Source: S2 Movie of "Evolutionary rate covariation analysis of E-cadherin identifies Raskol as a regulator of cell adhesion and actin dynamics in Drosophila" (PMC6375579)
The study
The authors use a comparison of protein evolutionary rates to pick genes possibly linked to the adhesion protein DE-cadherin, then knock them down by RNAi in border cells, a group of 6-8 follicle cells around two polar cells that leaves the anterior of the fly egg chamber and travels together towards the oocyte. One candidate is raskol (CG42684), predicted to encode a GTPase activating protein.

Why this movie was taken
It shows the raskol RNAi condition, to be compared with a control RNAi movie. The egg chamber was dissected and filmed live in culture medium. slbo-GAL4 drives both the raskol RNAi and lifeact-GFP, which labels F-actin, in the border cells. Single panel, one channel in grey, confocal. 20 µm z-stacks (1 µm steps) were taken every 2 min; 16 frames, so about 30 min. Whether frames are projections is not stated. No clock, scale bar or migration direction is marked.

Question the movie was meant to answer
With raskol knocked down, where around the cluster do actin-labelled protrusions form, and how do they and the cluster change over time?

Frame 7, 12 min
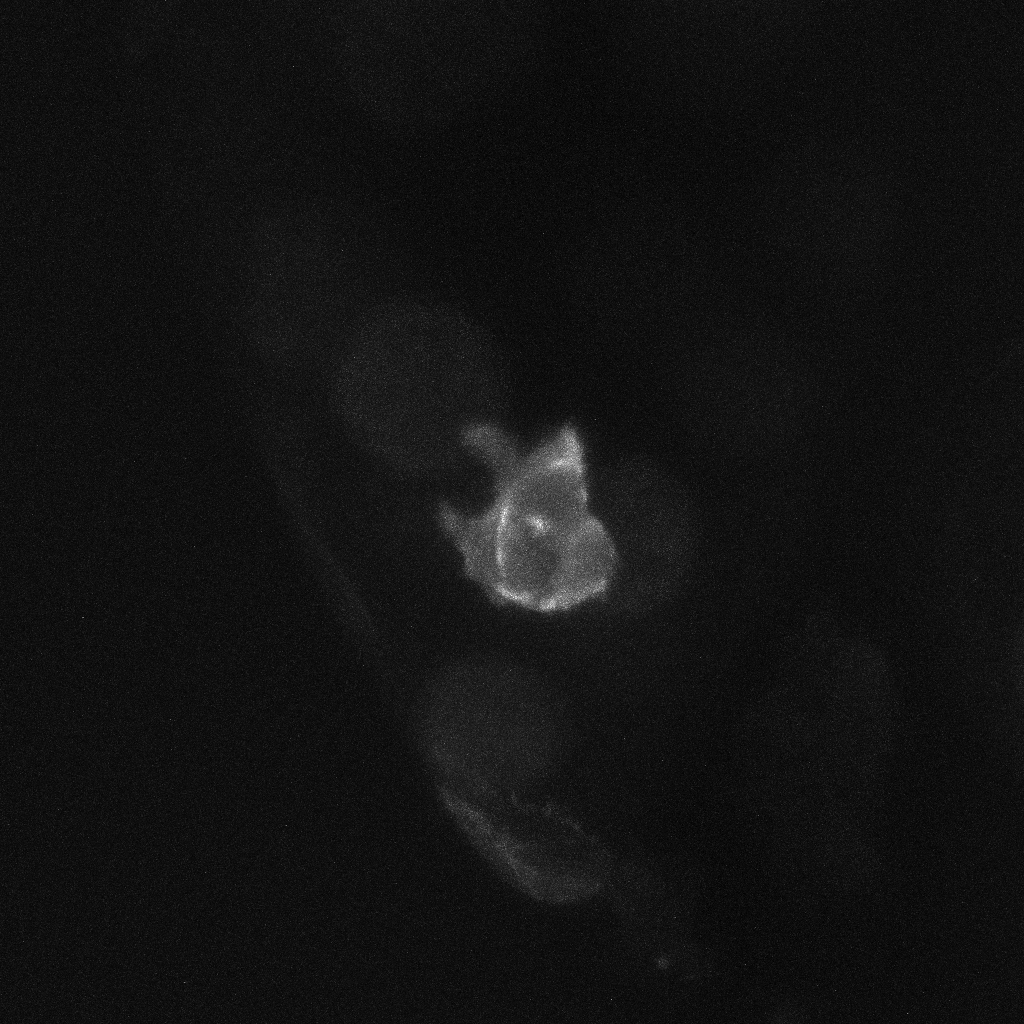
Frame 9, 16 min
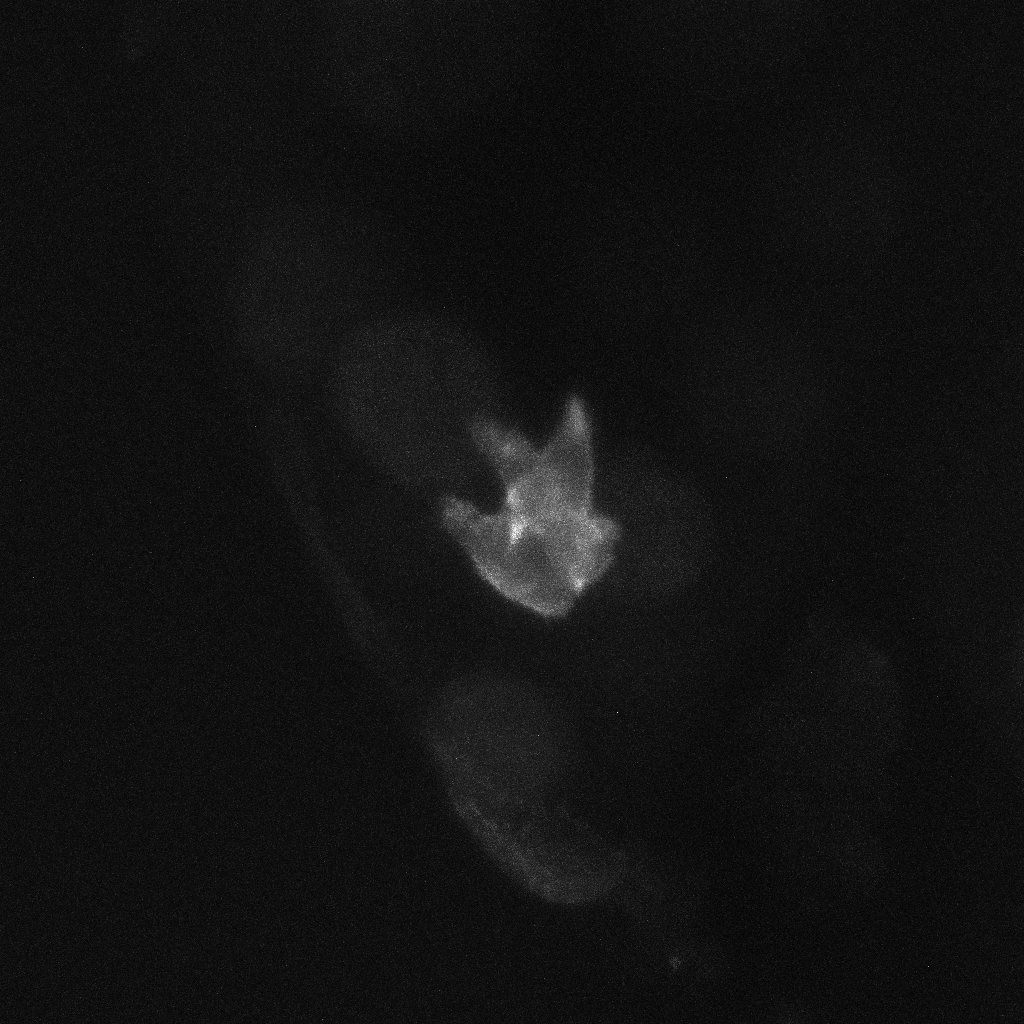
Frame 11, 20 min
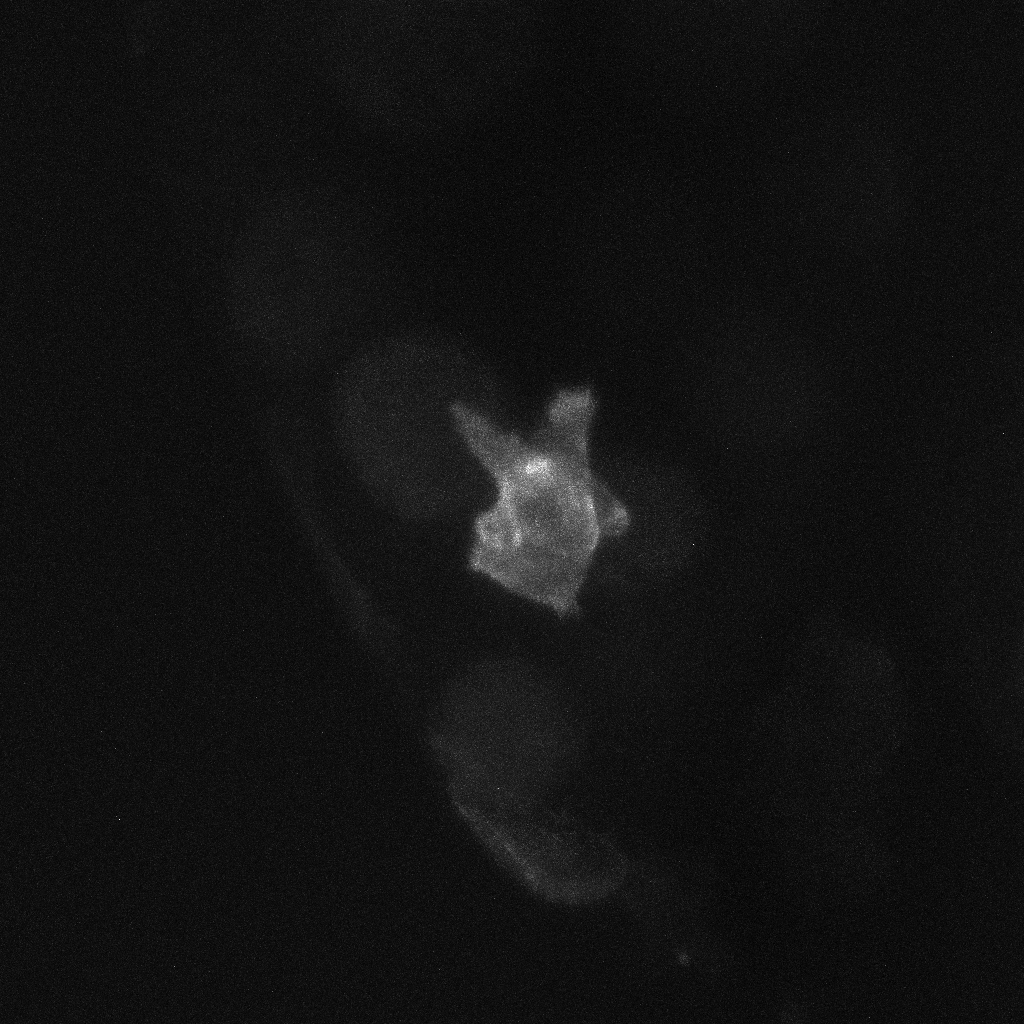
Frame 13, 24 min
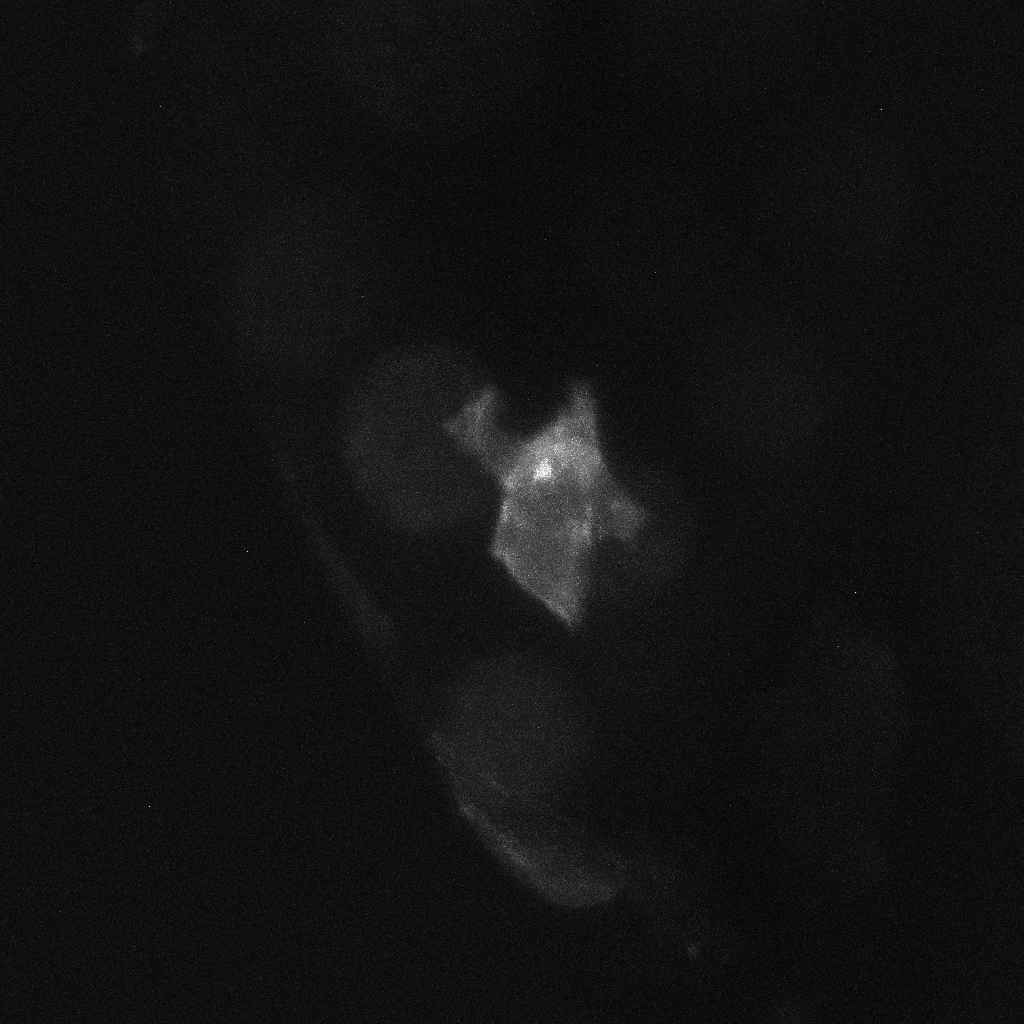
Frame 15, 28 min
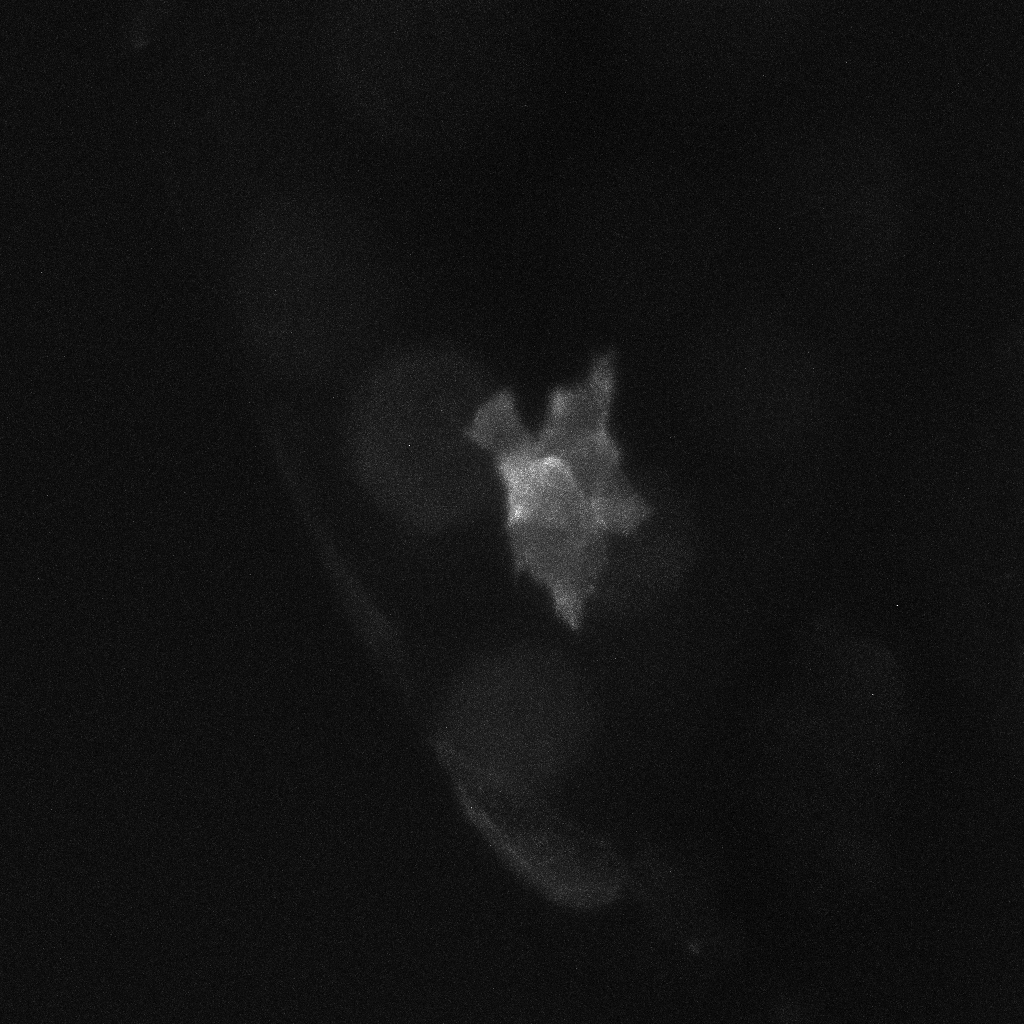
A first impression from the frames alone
The two front arms may alternate tip shape in a roughly 8 min see-saw. Seen: the lead tip is blunt at 10 min, pointed at 12-16, blunt or hooked at 18-20, a narrow spike at 22-24, blunt and actin-rich at 26, then tapered by 30. The second arm tends to do the opposite. It is curved and diffuse at 12-14 when the lead is sharp, pointed at 18-20 when the lead is blunt, and swollen or forked at 22-24 when the lead is narrow. At 26 both are blunt, which breaks the pattern. Inference: two leading cells may exchange a limited pool of actin or Rac activity, or inhibit each other through tension, so a failed choice of leader would look like alternation rather than independent noise. Weakened GTPase inactivation could let both sites keep re-firing. Only two or three cycles are visible at 2 min sampling, so periodicity is tentative.

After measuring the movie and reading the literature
Two front arms change shape, without proven alternation
In one cluster of migrating fly egg chamber cells with raskol reduced, the two front arms do switch between blunt and pointed tips, but over 11 frames measurement does not show that they take turns or keep an 8-minute beat.

The take-turns claim rests on one pair of arms in one cluster over 11 frames, and it did not pass the tests it needs: 0 of 6 metrics are anticorrelated once slow trends are removed (best-of-six p=.79), and the arms share no period. Replication, Rac activity, tension and cell identity could not be tested here.

Border cells normally keep their main protrusion at the front. In this raskol RNAi cluster two long arms share the front from about 10 min. Their tip shapes do change: the lead goes from a rounded cap (frame 6) to a spike (8), club (10-11), spike (12), blunt (14) and sharper (15); the second arm is pointed at 10-11 and swollen or forked at 12-13. A bluntness score follows the lead, .40 to .21 and back. Neither saturation nor repeated frames explain it.

If the arms traded actin, one tip should gain as the other loses. Tip lifeact correlates at -.14 and arm area at +.27. The arms are in opposite states in 4 of 11 frames by bluntness and 6 of 11 by tip width.

Some measurements lean towards a see-saw. Width 25 px behind the tip has rho -.66 (single p about .02, family p=.08) and r -.48 (family p=.21), and moves oppositely in 8 of 10 steps (p=.06); bluntness and area do so in 7 of 10 (p=.16). Detrended, width falls to -.17. A clean see-saw would have been detected, a noisy one could be missed (28% power when noise equals signal). The lead alone may cycle at 7-7.5 min, but this does not clear surrogate noise (p=.06-.26).

The clock is also uncertain. Fig 6I shows this cluster, and its panels marked 0-10 min look like frames 1, 3, 5, 7, 9 and 11, which at 2 min per frame span 20 min.

The other movies cannot settle it: S1 has a front pair only in its last frames, though its single protrusion also varies in tip shape; S3 and S4 have no comparable pair.

My inference, about 65%, is uncoupled remodelling of two protrusions in a cluster where, as the paper reports, protrusions form all around. Seesaw between arms is known within single cells (PMC12757058) and Rac1 partition in border cells is known (PMC9556596). Nothing new is established; competition between two leading cells remains an untested idea.

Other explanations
1) Antagonistic see-saw between two leading cells (shared Rac or actin, or tension). For: the leaning measurements above. Against: gone on detrending, no tip lifeact or area exchange (r=-.14, +.27), no shared period. About 10%.
2) A lead-only shape cycle of roughly four frames, uncoupled. For: bluntness minima at frames 4, 8, 12, 15, R2 .60-.76. Against: p=.06-.26, three cycles, timebase uncertain. About 15%; compatible with the main reading.
3) Focus, projection or tilt. For: left arm lies over a nurse nucleus (local background 25-29 v 15-18 near the lead), looks diffuse at 12-14 min; sharpness falls slowly .039 to .033. Against: drift is gradual while shapes flip within one or two frames. About 5% as the whole cause; plausible contributor to 'diffuse' calls.
4) Arm identity: at 28 min another short tip appears between the two arms, so which cell forms each tip is unknown. About 5% as the whole cause; a contributor that cannot be quantified.

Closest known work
Nearest idea: PMC12757058 (opened at passages), seesaw oscillations in actin tip area between competing arms of one HUVEC at junctions, model and data; it cites Ron et al. 2024 (not opened). Same: competing arms. Differs: within one cell on patterned networks; here the arms may belong to different cells and no antiphase was established.
Nearest in this tissue: PMC6375579 (source, opened), protrusion positions and counts in this cluster. PMC9556596 (opened at passages), two switchable Rac1 pools, protrusion v cable; not alternation between leaders. PMC6718686 (opened at passages), Misshapen loss gives more, longer-lived protrusions all round; no pairwise timing in passages read. PMC5382290 (opened at passages), 3D border cell protrusions, cyclic protrusion mentioned. PMC11519390 (opened at passages), CYRI restrains Rac-WAVE and cluster cohesion. PMC10150694: abstract only, competing fronts in neutrophil-like cells.
Left as new: nothing established; only the untested idea of see-saw between two leading cells.

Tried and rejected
Five tip metrics at three thresholds plus arm area; start at frame 4 or 6; detrending, differencing, leave-one-out, Spearman, median split, step-sign test, circular shift, family-wise permutation, periodicity against AR(1) and shuffled surrogates, synthetic antiphase power. Permutations ignore autocorrelation, so the small raw p values for width at 25 px are if anything optimistic. Saturation, duplicate frames, and focus drift checked and do not produce the shape flips. Tip seeds were placed by eye. The match of Fig 6I panels to frames is visual, not computed.

